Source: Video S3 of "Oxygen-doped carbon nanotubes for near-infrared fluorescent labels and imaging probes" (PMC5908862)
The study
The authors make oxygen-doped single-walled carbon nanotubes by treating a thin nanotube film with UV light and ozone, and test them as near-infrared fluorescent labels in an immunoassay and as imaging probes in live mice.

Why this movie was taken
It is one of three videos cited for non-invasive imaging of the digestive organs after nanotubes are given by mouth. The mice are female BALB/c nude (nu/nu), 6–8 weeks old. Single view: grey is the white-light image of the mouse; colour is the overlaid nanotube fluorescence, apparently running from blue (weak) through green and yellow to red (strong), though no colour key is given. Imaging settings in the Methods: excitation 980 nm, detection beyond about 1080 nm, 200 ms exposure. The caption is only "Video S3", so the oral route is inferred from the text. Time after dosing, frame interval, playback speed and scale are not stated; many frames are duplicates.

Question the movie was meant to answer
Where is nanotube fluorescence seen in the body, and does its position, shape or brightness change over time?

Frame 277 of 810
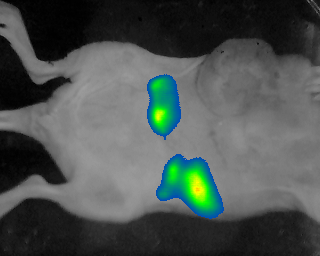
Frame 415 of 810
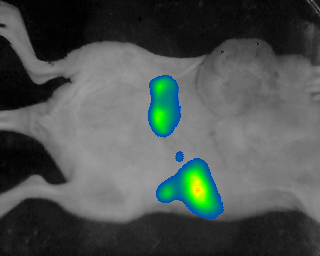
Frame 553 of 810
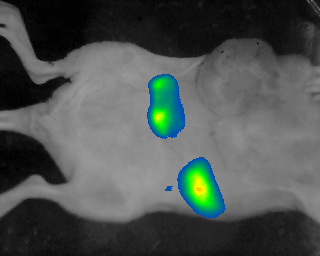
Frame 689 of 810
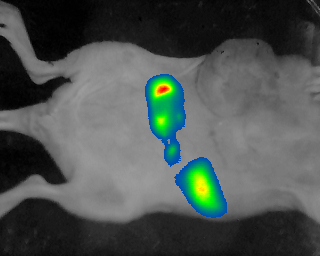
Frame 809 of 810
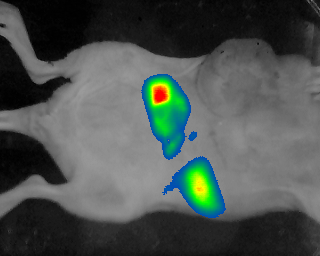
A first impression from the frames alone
A weak node creeps outward along the headward side of the far loop well before the obvious late bulge, suggesting slow transport in a separate gut limb. Seen in the sampled frames: a small local maximum sits at the midline tip in frames 531 and 578, at the headward midline corner in 601, and farther out along the rim in 624–647, 670 and 689–716. In 739 a node is again near the midline corner. In 762, 785 and 809 a brighter node lies progressively farther out and ends beside the outer centre. The notes describe only the later bulge. Inference: one or two small packets travel outward through a thin limb lying against the far loop. Over the same number of frames this creep covers several-fold less distance than the early bolus crossing, so the same gut may show both a fast and a slow mode of transport. The node could instead be fixed sites lighting up one after another.

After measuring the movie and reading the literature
One gut packet creeps before others rush past
In one movie of one living mouse, a single faint blob of fluorescent gut contents crept along the edge of a gut loop for about 170 movie frames, and two brighter blobs then rushed along nearly the same line about six times faster and merged.

This rests on one creeping packet, in one of three movies, in one animal. Speed in real units, anatomy and direction along the gut could not be tested, and a proposed source for the packets failed its test.

The first reader saw a weak node creep outward along the headward edge of the far gut loop. The movement is real. A curved kymograph shows a narrow sloping ridge. From frame 571 to about 731 the packet went from 9 to 46 px at 0.205 px/frame, rho 0.99, with constant width. Eight earlier windows scored about 4 against 17, and shuffled frames reached at most 10. A tracker without the forward corridor, but with the tip excluded, also found it up to frame 673. One moving spot fits better than up to six fixed ones, though only narrowly better than six (17% against 19% unexplained). The loop's own bright spot moved the other way.

The reader's list merges several packets. The spot at 531 is separate. The node at 733-739 is another and retreated. At 761 two bright packets coexist and they merge by 773. This late pair covered about 31 px in 26 frames, six times the creep. A node after 797 stood still. The early bolus was 2.5-4 times faster than the creep.

The reader suggested a separate limb to explain slowness. Slow and late packets lie within about 5 px at matching heights, no more than a node's width. That favours one limb carrying contents in stop-and-go fashion, but it is inference: two overlying limbs could coincide in projection.

I first thought flushes of the stomach-side lobe delivered the packets. Three of three flushes at 521-619 were followed by a tip spot, but none of twelve at 203-501 gave a comparable rise, and correlation was at most 0.22. The origin is unknown.

S2 and S1 show no discrete creeping packet; S2 gave one sloping ridge that follows the retracting limb edge.

The source paper cites the videos collectively for gut motion and transit and plots nothing from them; Fig. 3b is a single still. The nearest paper opened tracks clusters of contents in neonatal rats with varying speed, reversals and splitting; another contrasts slow segmentation with faster peristalsis in mice. What remains is one example of a long creep followed by faster packets along nearly the same line, an ordinary kind of gut behaviour, clearly seen but of modest novelty.

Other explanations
1. Fixed sites or pockets lighting in sequence: about 8%. Against: six fixed sites still fit slightly worse (19%) than one moving spot (17%). For: plateau at 615-649 and step near 650 permit hops between a few pockets; the late group is step-like.
2. Whole-loop tilt, breathing or sliding: about 3%. Landmark goes the other way; about 4 degrees cannot give about 38 px. The 0.4 wobble correlation shows a small contribution.
3. Display or compression artefact: about 2%. The node is a local peak inside the colour range, not only an outline. The greyscale registers no drift, but a still background image would give the same.
4. A travelling gap between contractions, or a depth change, rather than a conserved packet: about 15%, overlapping the main explanation; fading at 715-739 may be depth. Cannot be run from mapped colour.
5. Nanotube aggregate or mucus-bound material creeping while fluid passes: cannot be separated.
6. Two overlying limbs, slow and fast: about 30%, not excluded by projection.

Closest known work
Nearest: PMC13382320 (opened), orally given ink in neonatal rats, single clusters of contents tracked in 3D; speed varied substantially, including within one segment, with backward moves and splitting. Differs: species, age, photoacoustics, 4.5 s track, no long creep.
PMC7966380 (opened by passages): live mouse intestine after gavage; peristalsis, segmentation, slower rhythm under anaesthesia; says short-segment segmentation activity propagates slowly compared with peristalsis. Differs: contraction maps, not one packet followed.
PMC7817771 (opened by passages): excised mouse intestine; contraction clusters alternating with quiescent patches, about 7-15 s rhythm, a plausible basis for stop-and-go. No packet tracking.
PMC5908862 (source, opened). PMC10703907 and PMC4182873 seen only as search hits.
Left as new: a single example of a long creep followed by faster packets along nearly the same projected line.

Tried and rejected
Delivery from stomach-side lobe flushes: my first count (3 of 3) used only frames after 501; over all flushes from 203 it is 3 of 15, leaving out 739 when the tip was already full. Rejected as a rule. Unconstrained tracking including the tip (jumped). Line scan on the footward rim: high score (14.9) most likely the late red bulge, so not specific there. Line scan and ridge tracker on S2: edges and a fixed blob. Conversion to mm/s: no scale or time base. Periods (lobe about 37 frames, stomach edge about 6) not turned into rates, as frame timing is unknown and every second frame was kept.

